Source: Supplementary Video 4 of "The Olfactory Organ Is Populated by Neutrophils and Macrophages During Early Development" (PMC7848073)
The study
The authors look at immune cells in and around the olfactory organs of zebrafish larvae, and at what these cells do when the olfactory sensory neurons are exposed to copper, a metal known from earlier work to damage them.

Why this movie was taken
To film neutrophils together with the blood vessels near the olfactory organs. One living, anaesthetised 5-day-old quadruple transgenic larva (fli1a:EGFP; gata1a:DsRed; mpx:GFP; OMP:RFP) is seen in frontal view, in a single panel. Green marks both neutrophils (mpx) and the endothelium of vessels (fli1a), so these must be told apart by shape and movement. Red marks both ciliated olfactory sensory neurons (OMP), in the paired olfactory organs with axons running to the olfactory bulb, and erythrocytes (gata1a). Maximum projection of 300 µm depth, 3 µm sections, one image per minute for about 3.5 h; clock in minutes at upper left. Copper sulphate (10 µM final) was added at minute 37. Scale bar 150 µm.

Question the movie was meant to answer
Where are the neutrophils over time relative to the vessels and olfactory organs, and does anything about their position or movement differ before and after copper is added?

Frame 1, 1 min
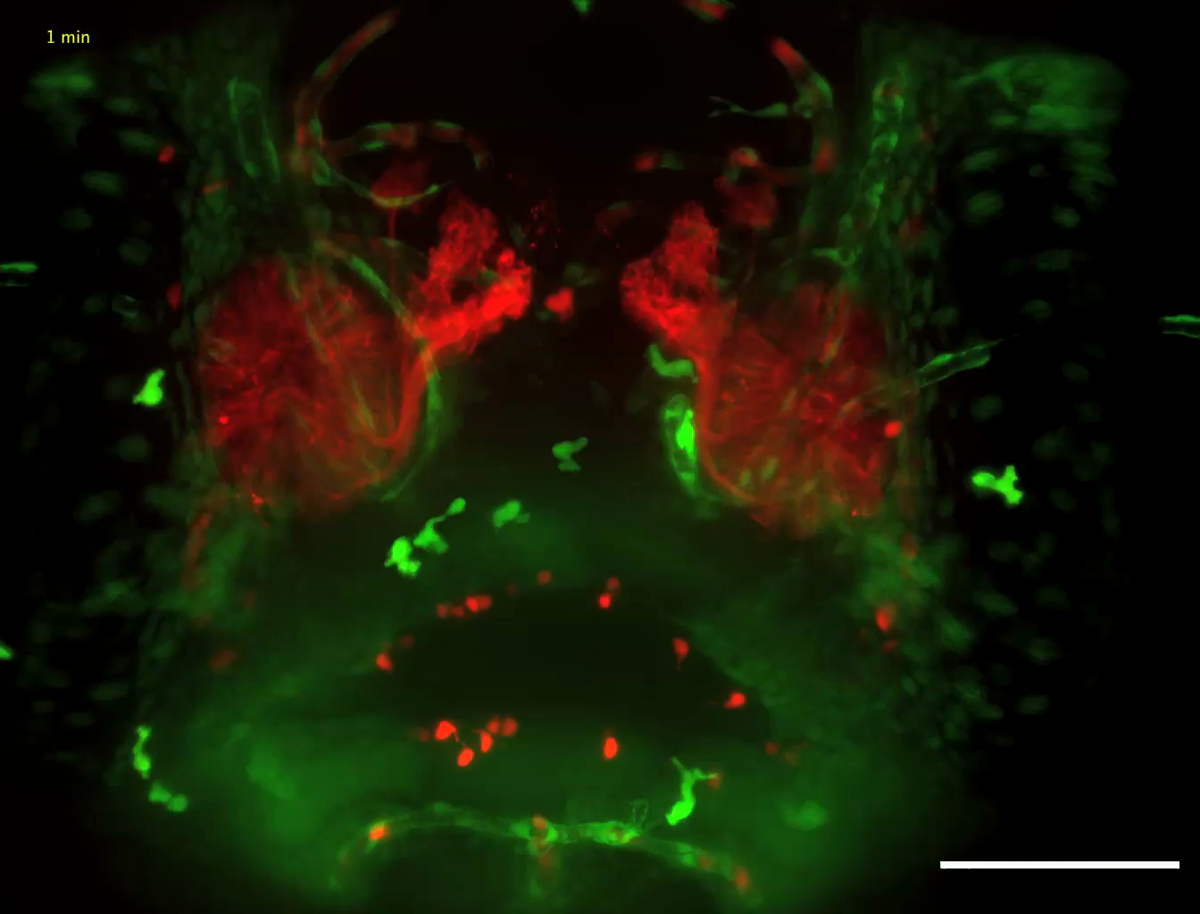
The paired olfactory organs are at rest, 36 minutes before copper, with only a few neutrophils nearby. In each organ, OMP-positive ciliated sensory neurons form a radial rosette. Their dendrites reach the water-filled nasal pit, and their axons gather into a medial bundle ending in bright terminals in the olfactory bulb. This open contact with water lets the neurons detect odours but also exposes them to dissolved toxins and microbes.

The fli1a-labelled endothelium forms slender, continuous tubes, including one curving along the medial side of each organ. Gata1a-labelled erythrocytes inside some vessels show where blood runs. The separate round cells around the mouth are harder to assign from one frame.

The mpx-labelled neutrophils are the compact, bright, irregular bodies, about ten in view. Several sit in the tissue between the organs and the mouth, some elongated or lobed as crawling cells are. Two lie against the medial edge of one organ, one of them along its vessel; the projection cannot show whether it is inside. None is clearly within either rosette.

Copper damages these neurons in earlier work. The test is whether neutrophils then move to the organs, and whether they come from surrounding tissue or along vessels.

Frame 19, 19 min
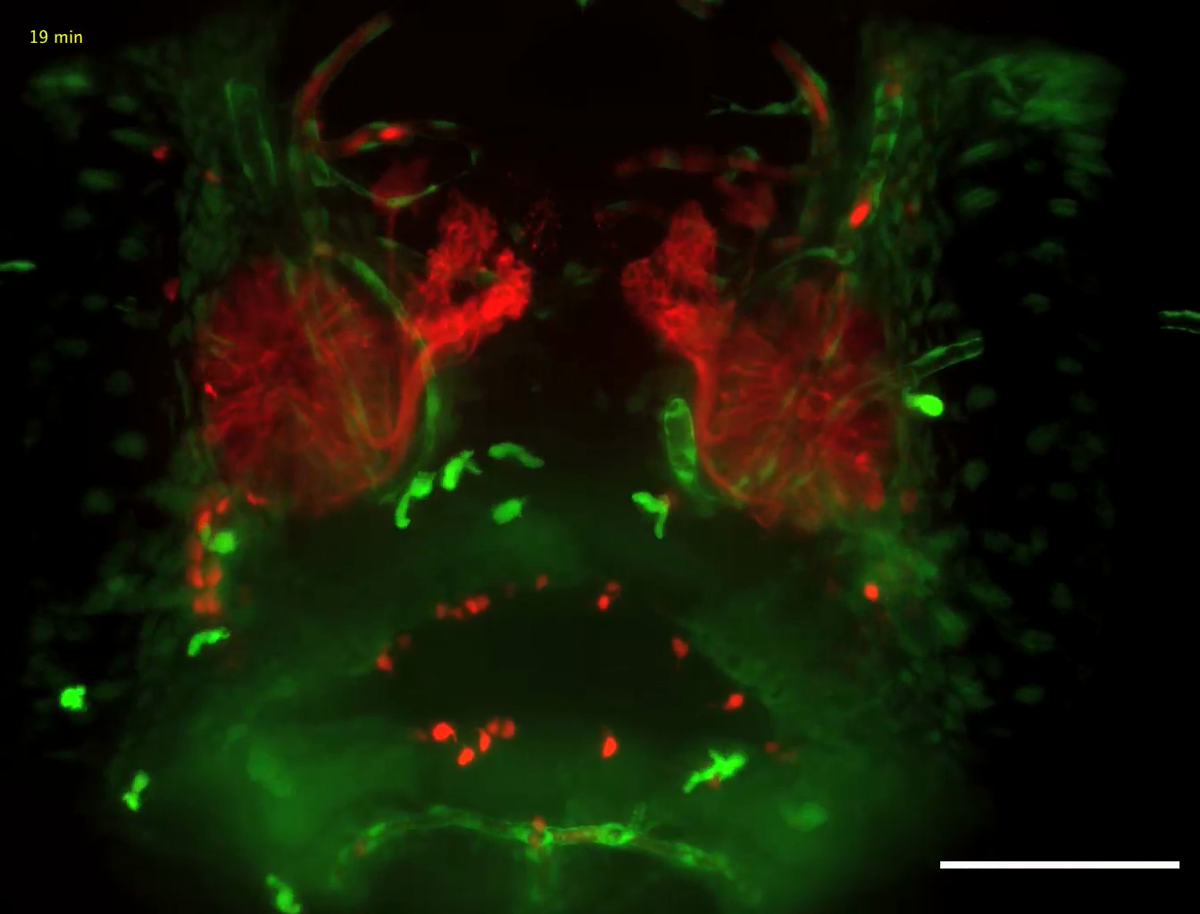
The neutrophils are already patrolling 18 minutes before copper: they keep changing shape and position, as expected of actin-driven crawling, but do not converge on the organs. The group between the organs and the mouth disperses and regroups. One neutrophil from the lateral tissue reaches the outer edge of one organ by about 10 min, then appears below it beside a vessel, so brief contact occurs without injury. Another is now rounded against the other organ's lateral edge. Neither rosette is visibly infiltrated.

The bright neutrophil in or against the medial vessel leaves it. It fills part of the tube until 5 min, flattens along the midline-facing wall by 7–8 min with a process reaching into the tissue, lies outside at 9 min and then crawls away, leaving a hollow endothelial tube. This sequence suggests that it crossed the wall, so neutrophils probably leave vessels here without injury, although crawling over the outer surface would look similar.

Gata1a-positive erythrocytes keep changing position within vessels, so blood still flows. The round cells around the mouth have not moved, so they are not circulating erythrocytes; they are possibly OMP-reporter-expressing epithelial cells.

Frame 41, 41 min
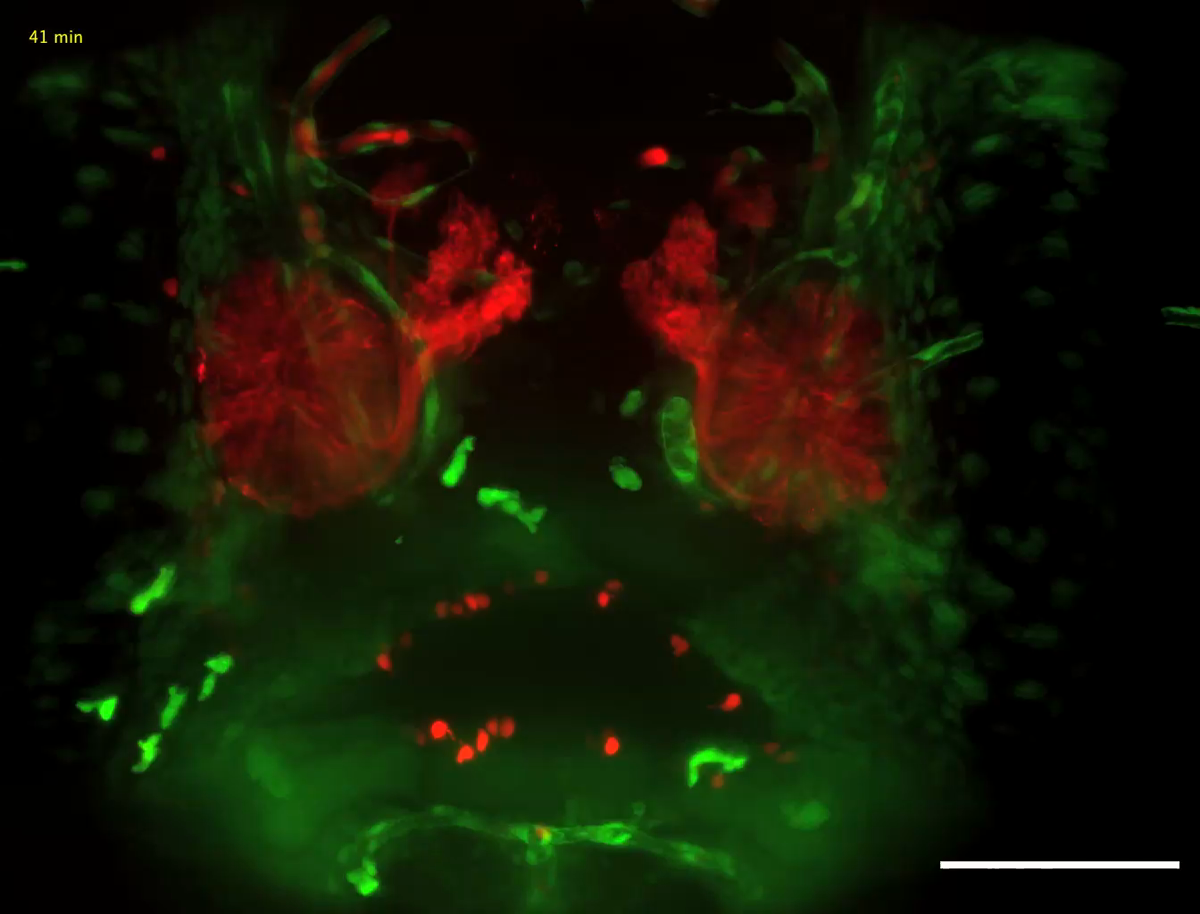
The neutrophils are still roaming at 41 minutes, four minutes after copper, with no convergence on either olfactory organ. The one beside the lateral vessel overlapped the lower edge of a rosette from about 21 to 24 min, retreated past the erythrocytes into lateral tissue, paused there at 36–39 min, and has now turned back toward the organ. The turn comes two to three minutes after copper, but this cell had already come and gone once, so one reversal cannot show that copper caused it. The neutrophil at the other organ's outer edge climbed to a dorsal vessel by 23 min and dimmed along it from about 30 min. Brief organ contact is therefore part of baseline patrolling.

Several neutrophils lateral to the mouth are now elongated, also pointing toward that organ. Others crawl between the organs, two near the medial vessel but apparently outside it.

The OMP-positive axon bundles and terminals persist. One rosette looks rounder, possibly from slight tissue movement or an early neuronal response. The erythrocyte column beside that organ thinned before copper, so it probably reflects fluctuating flow.

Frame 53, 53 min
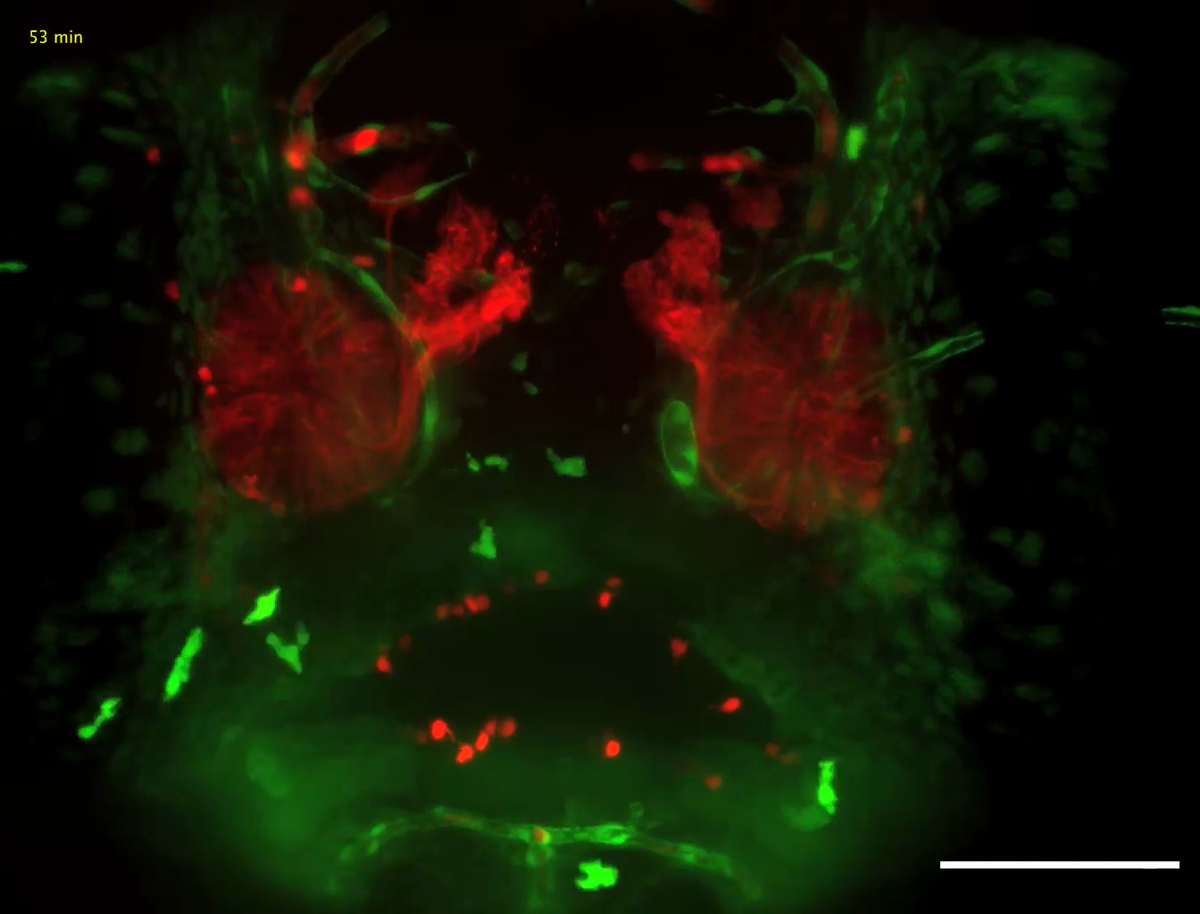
Sixteen minutes into copper, the sensory neurons are changing before neutrophils gather. The OMP signal of both rosettes began to fall faster at about 40 min, at roughly five times its earlier rate, and by 53 min is about a tenth lower than when copper was added; the dendrites look smoother, while the axon bundles persist. Both organs changing together soon after copper suggests neuronal injury more than bleaching. On one organ's lateral margin, a bright elongated cell, probably a neuron, loses its process and rounds up by 46 min, and two round bodies lie there by 52 min, as a dying cell might leave.

One neutrophil makes the clearest organ visit so far, but the others have not followed. The cell that turned back after copper crawls beside the erythrocyte-filled vessel, reaches the organ's lower lateral margin by about 47 min and overlaps the rosette's lower border at 50–51 min. It dims on the way, probably because it moves deeper, so entry into the epithelium is unproven.

Its lateral neighbours keep reorienting, while those between the organs disperse. Another neutrophil crawls roughly 140 µm along the vessel below the mouth in about 10 min, too slow for carriage in flowing blood. One also reappears beside the opposite dorsal vessel.

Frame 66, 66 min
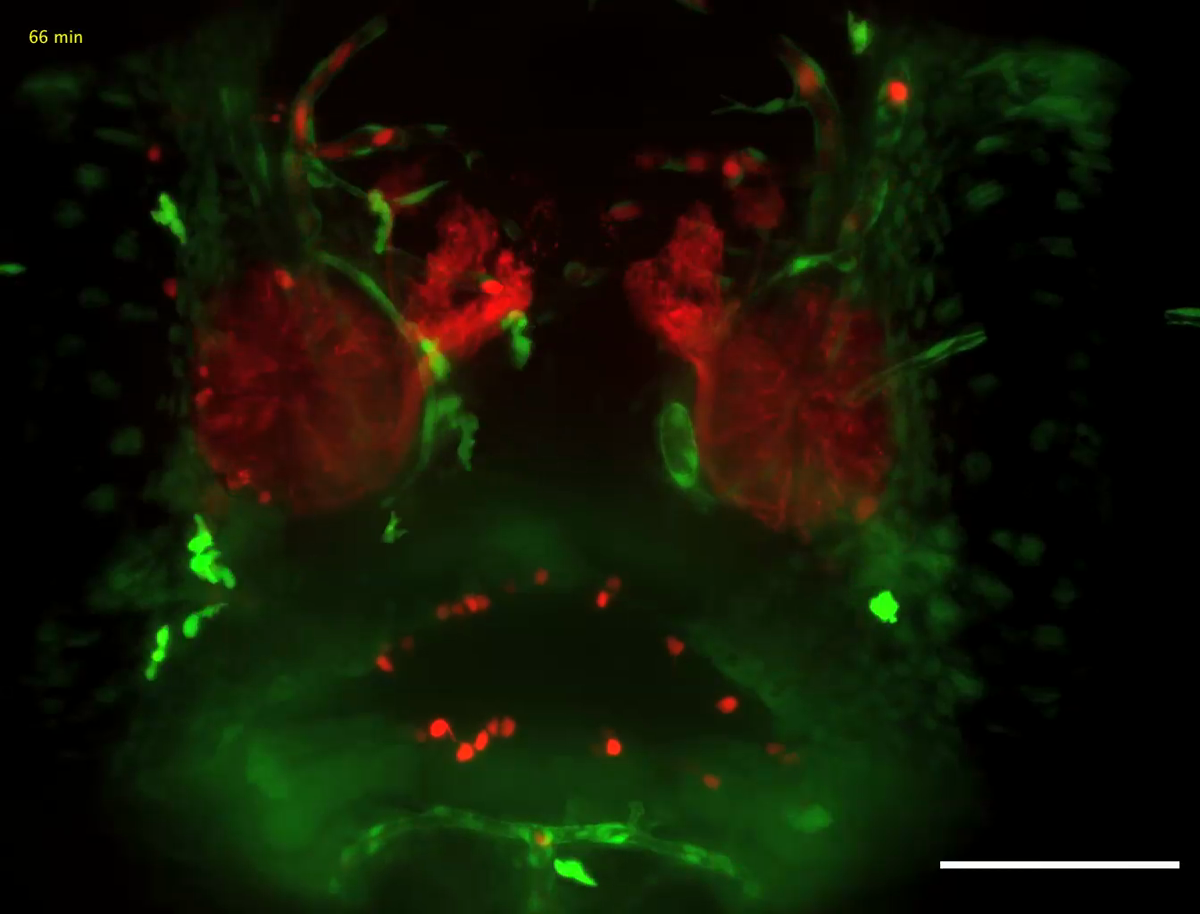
Eighteen to 29 minutes into copper, neutrophils are shifting from scattered patrolling toward the organs, the first hint of recruitment, while the neurons keep deteriorating: the OMP signal of both rosettes is now nearly a fifth below its level at copper addition, and more bright round bodies line one organ's lateral margin.

Around that organ's medial side, several neutrophils now lie where the axon bundle leaves the rosette, beside the medial vessel and along the bulb. The first appeared along the bundle at 55 min and reached its exit by 57 min. At 60–62 min one lay over the rosette's medial rim, then it returned to the exit. Cells formerly between the organs probably joined it, leaving the midline nearly empty.

Contact is still mostly transient. One neutrophil climbed that organ's lateral edge at roughly 20 µm/min and continued past it by 66 min. At the opposite organ, a neutrophil moved from the medial vessel to the axon exit, then along the dorsal border beside a vessel. Another approaches from lateral tissue, but the dorsal one left.

These routes suggest crawling through tissue and along outer vessel walls, probably guided by injury signals, although visits also occurred before copper. The axon bundles persist, and lasting entry into either rosette is not evident.

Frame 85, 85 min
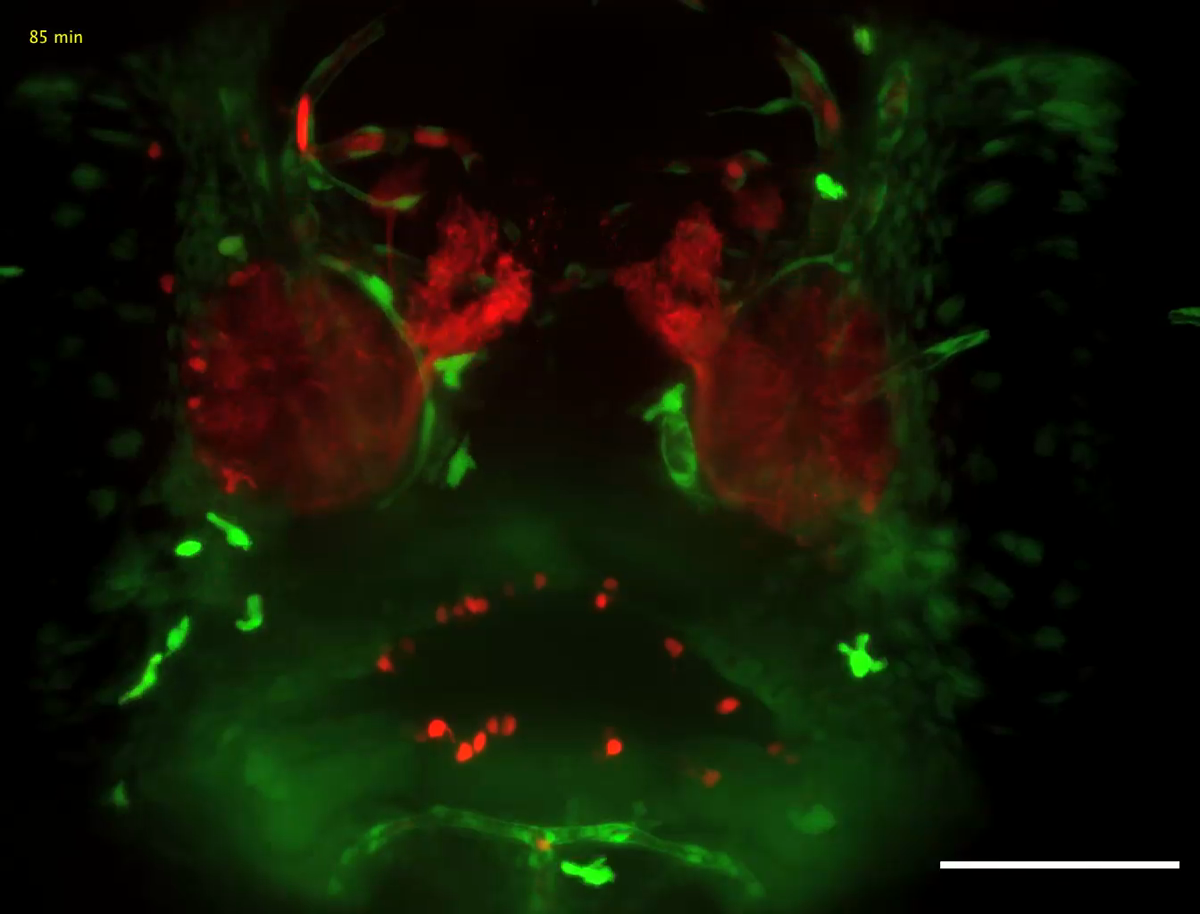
Between 29 and 48 minutes into copper, neutrophils are starting to linger along the medial sides of both organs, strengthening the hint of recruitment. At one organ, two or three stay near the axon exit and medial vessel throughout. Another descends from above and settles against the vessel on the dorsomedial border from about 79 min. A neutrophil leaves that side's olfactory bulb, and one overlaps the opposite bulb by 72 min; if it is the same cell, it crossed the midline at nearly 30 µm/min. By 80 min a neutrophil has reached the second organ's axon exit, and it then stays beside the medial vessel, probably held by local injury signals.

Recruitment is not uniform: a lateral neutrophil reaches the second organ's lower margin at 72 min, then turns back toward the mouth, and the opposite lateral group remains below its organ. Lasting entry is not evident.

The OMP-positive dendrites are clearly fading by 85 min: both rosettes have lost about a quarter of their signal since copper and much of their fine radial pattern, although the loss is now slowing. The axon terminals have dimmed only about half as much, and the bundles persist, so the injury probably falls hardest on the dendrites and cell bodies.

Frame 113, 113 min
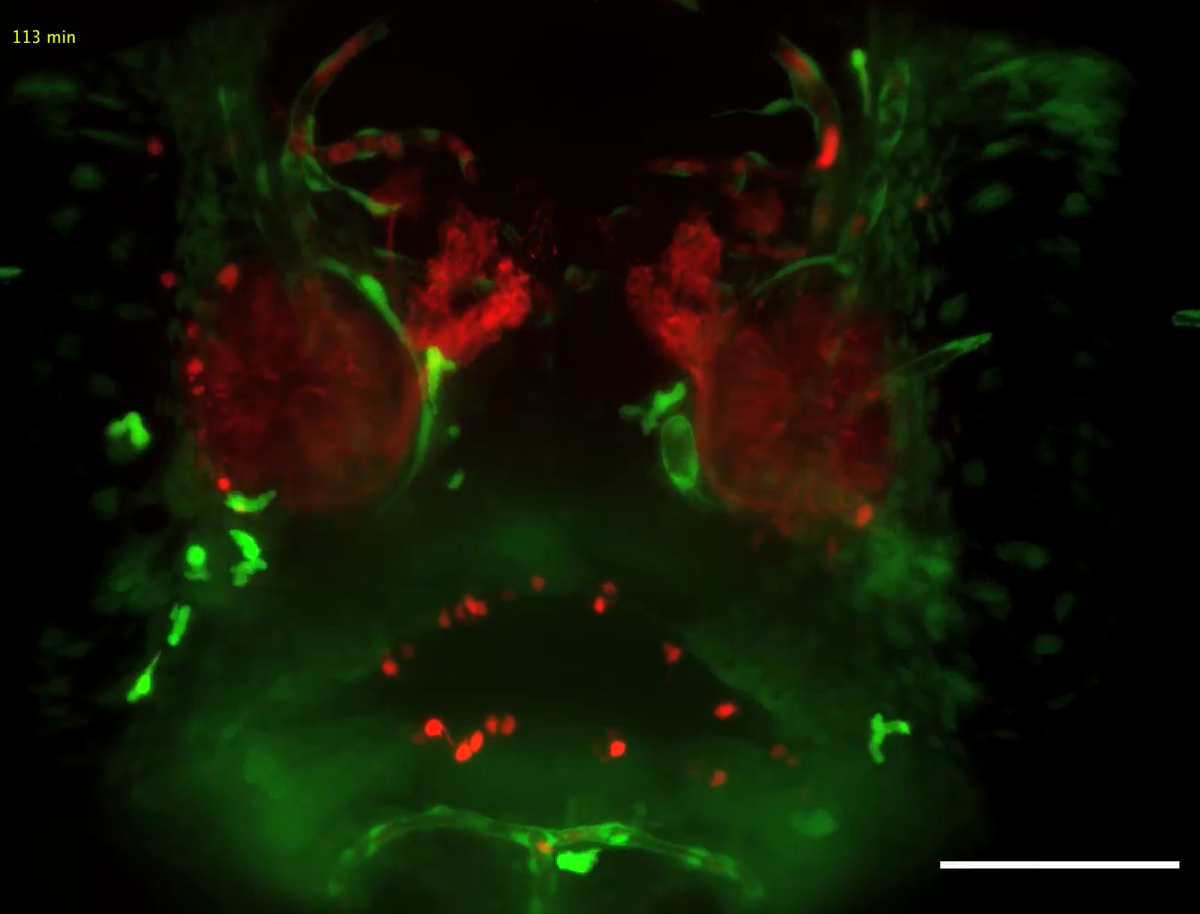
Forty-eight to 76 minutes into copper, neutrophils keep accumulating around one organ, but by turnover as well as retention. A neutrophil holds its axon exit throughout, changing shape and finally stretching along the medial vessel, so it is alive and probably held by local injury signals. The dorsomedial neutrophil stays parked on its vessel, hardly changing shape. A dim one overlaps the dorsolateral rosette near a bright round body at 89–97 min, then leaves. Lateral neighbours gather beneath the organ by 99 min, and one flattens against its lower border at 113 min. Another crawls down the lateral side at roughly 20 µm/min without entering.

At the opposite organ, the medial neutrophil stretches up through the axon exit at 96 min and joins another on the dorsal vessel by 97 min. The one nearer the exit then comes back, reaching it by 104 min and the medial vessel by 106–108 min, so it is probably the same cell, shuttling along one track. This suggests guidance along vessel walls, though the projection cannot exclude travel inside. That side's lateral neutrophil moves away, then partly returns.

The fall in OMP signal has slowed to about its rate before copper, so the main neuronal loss came earlier. Axon bundles persist, and lasting rosette entry remains unproven.

